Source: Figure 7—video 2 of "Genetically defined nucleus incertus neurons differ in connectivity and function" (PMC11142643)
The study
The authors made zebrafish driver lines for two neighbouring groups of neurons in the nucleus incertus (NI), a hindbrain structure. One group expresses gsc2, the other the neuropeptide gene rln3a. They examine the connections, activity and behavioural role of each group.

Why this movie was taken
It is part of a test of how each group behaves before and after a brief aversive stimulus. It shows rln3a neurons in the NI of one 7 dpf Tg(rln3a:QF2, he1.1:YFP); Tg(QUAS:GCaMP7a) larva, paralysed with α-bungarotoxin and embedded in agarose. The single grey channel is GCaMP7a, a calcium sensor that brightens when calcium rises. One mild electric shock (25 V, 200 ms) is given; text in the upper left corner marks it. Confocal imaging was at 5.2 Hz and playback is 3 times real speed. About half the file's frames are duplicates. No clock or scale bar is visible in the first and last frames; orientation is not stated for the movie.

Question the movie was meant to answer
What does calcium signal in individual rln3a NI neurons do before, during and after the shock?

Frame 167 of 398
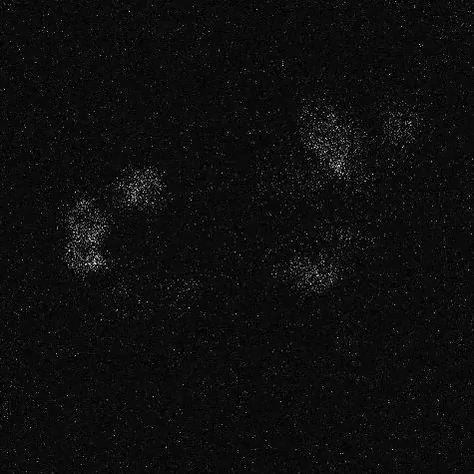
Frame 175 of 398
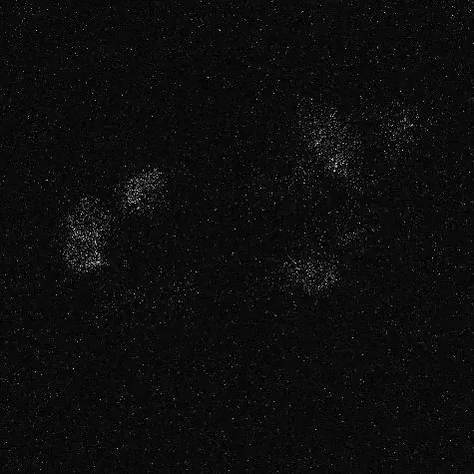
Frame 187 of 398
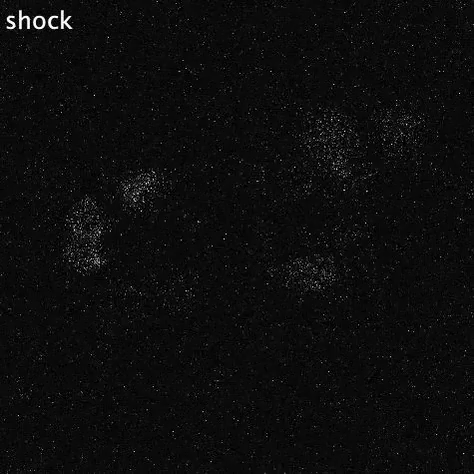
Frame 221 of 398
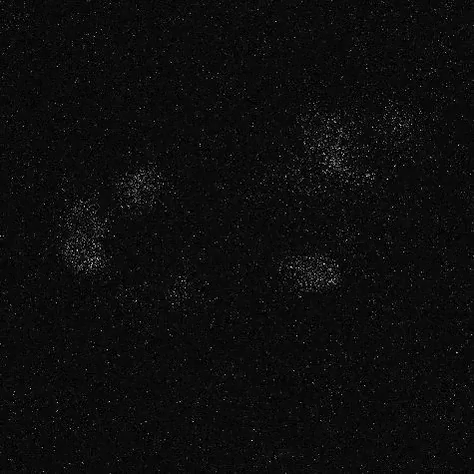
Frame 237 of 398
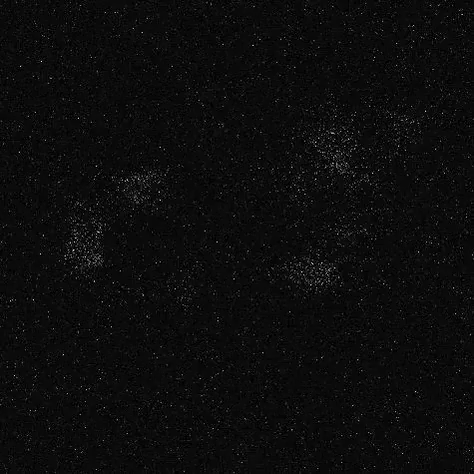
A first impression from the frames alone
Only a subset of rln3a neurons rises at the probable shock time, including a dim soma that stayed near noise in the larger spontaneous transient. Frames: about 2.5 s after the label appears, the lower cell doubles and the dim soma below the first group becomes a distinct patch (215, 221, 227), while the outer pair's lower soma, both main lobes and the faint cell stay level or fall. The dim soma barely stood out at 143-163, when every other cell peaked. Inference: aversive input may reach particular rln3a cells, so shock-recruited and spontaneously co-active cells may be partly different sets. The companion gsc2 recording, with the label on the same frames, starts its strong responses at this moment, which supports the timing. This is one trial, so a coincident spontaneous rise remains possible.

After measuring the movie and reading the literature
One shock, uneven calcium rises among neighbouring cells
When a young zebrafish got one mild shock, calcium rose clearly in three of ten imaged relaxin-3 cell regions, including a faint cell that had barely joined an earlier group-wide burst, but two or three others may have responded briefly, and one trial cannot show a fixed shock-responsive group.

The tests that would show a fixed shock-responsive group (repeated shocks, sham trials, input tracing) do not exist for this movie. What follows concerns ten cell-like regions in one larva and one shock.

Relaxin-3 neurons of the zebrafish nucleus incertus flicker on their own and, on average, respond briefly to shock. Here the response is uneven. Three of ten regions show a sustained rise: the lower cell, a dim soma, which about doubles, and the tip of the upper patch. Seven do not. With the falling baseline modelled, the dim soma and lower cell exceed every sham time and the tip all but 1.4%. Onsets near frame 207 match the abrupt gsc2 response in the identically labelled companion movie. Motion, focus proxies, background and saturation do not explain it. Even choosing the most favourable split of cells at every moment, contrast between cells is greatest at the shock.

Several measurements weaken 'only a subset'. With baseline modelled, the upper left, inner left and upper lobe cells show small rises with matching onset, though not beyond sham. Inner left's early step was as strong as the dim soma's. Rises as large occur spontaneously in the tip and sometimes the lower cell. Simple line fits put two onsets too early. The small neighbour named by the first reader did not rise, and the dim soma did join the earlier transient weakly. Uneven response is supported; exclusive recruitment is not.

Cause is untested. Cells still elevated from the preceding spontaneous transient responded less (rho -0.73, nine regions), a post hoc pattern expected from refractoriness but equally from stable identity; the related transient-size correlation is fragile. The idea of separate shock and spontaneous sets rests on one dim cell, and the other two risers are strong members of the spontaneous group. The gsc2 regions also respond unequally, so this is not special to rln3a cells.

The paper plots one rln3a neuron, an average of 76 and pooled amplitudes, each trace scaled to its own range, but not which simultaneously imaged cells respond. It shows that only some rln3a cells express nmbb. Mixed responses are known in rat incertus and in another larval peptide group.

I hold an uneven, shock-timed response in this trial at about 85%, strict subset recruitment at 40%, and a stable shock-recruited set at 18-20%.

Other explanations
1. Most cells respond, differing only in size and duration, with small responses masked by decay. For: matching onsets in left-pair top, inner left and upper lobe after baseline modelling. Against: these amplitudes are not beyond sham (0.07-0.23), and bottom left, faint, small neighbour and second dim region show nothing. About 55%.
2. State at the moment of shock (refractoriness after the large spontaneous transient). For: cells still elevated, or with larger relative transients, responded less (rho -0.73, p = 0.025, 9 regions; rho -0.70, p = 0.025, 10 regions). Against: the transient-size correlation weakens to p = 0.06 without the streak, 0.21 without the dim soma, 0.27 with six regions; all post hoc, on non-independent regions. Left-pair top was at 0.92 of its pre-transient level yet had no sustained rise. Cannot be separated from identity. About 40% as main cause of the inequality (overlaps with 1).
3. Coincident spontaneous event. For: lower cell has similar spontaneous rises near frames 21 and 133. Against: those recruit 6-8 of 10 regions, and the contrast between cells at the shock (2.58; 2.73 at frame 203) exceeds the movie's maximum elsewhere (2.07). About 10-15%.
4. Focus shift: shape and position nearly unchanged. About 5%; axial shift of the dim soma not fully excluded.
5. Neuropil light: haze itself rises +1.1 and may add to tip and streak, which lie beside it; it is remote from the dim soma and lower cell. About 10% for those two, higher for tip and streak.

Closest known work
Nearest: PMC11142643 (source, opened). Same experiment; average rln3a shock response and spontaneous fluctuation known. Left as new: only the cell-by-cell inequality in one trial and the weak spontaneous coupling of the dim soma.
PMC8044989 (review, opened): says a majority, not all, of rat relaxin-3 NI neurons increase firing to CRF (citing Ma et al. 2013, PMC3764641, not openable); same idea of mixed stress responses, different species and stimulus.
PMC9613822 (opened): individual CRF neurons in larval zebrafish respond heterogeneously to light and dark; same kind of result in another peptidergic group.
PMC8913896 (opened): molecularly mixed rat relaxin-3 NI neurons; no shock.
PMC5282529 (opened): larval NPVF neurons and noxious heat, as population sums.

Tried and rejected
NMF without ROIs: a lower-cell component peaks after the shock, but components mix cells. Hand-picked selectivity score, first of 180 windows, circular; replaced by best partition at every time. Fast-step test: positive only for dim soma and streak. Broken-line onsets: confounded by falling baselines; replaced by decay-plus-response fits, whose kernel choices are mine. Refractory correlation: fragile when regions are dropped. Relative sizes of other shared events do not correlate significantly with shock response. Searches found no single-cell shock study of zebrafish NI beyond the source.

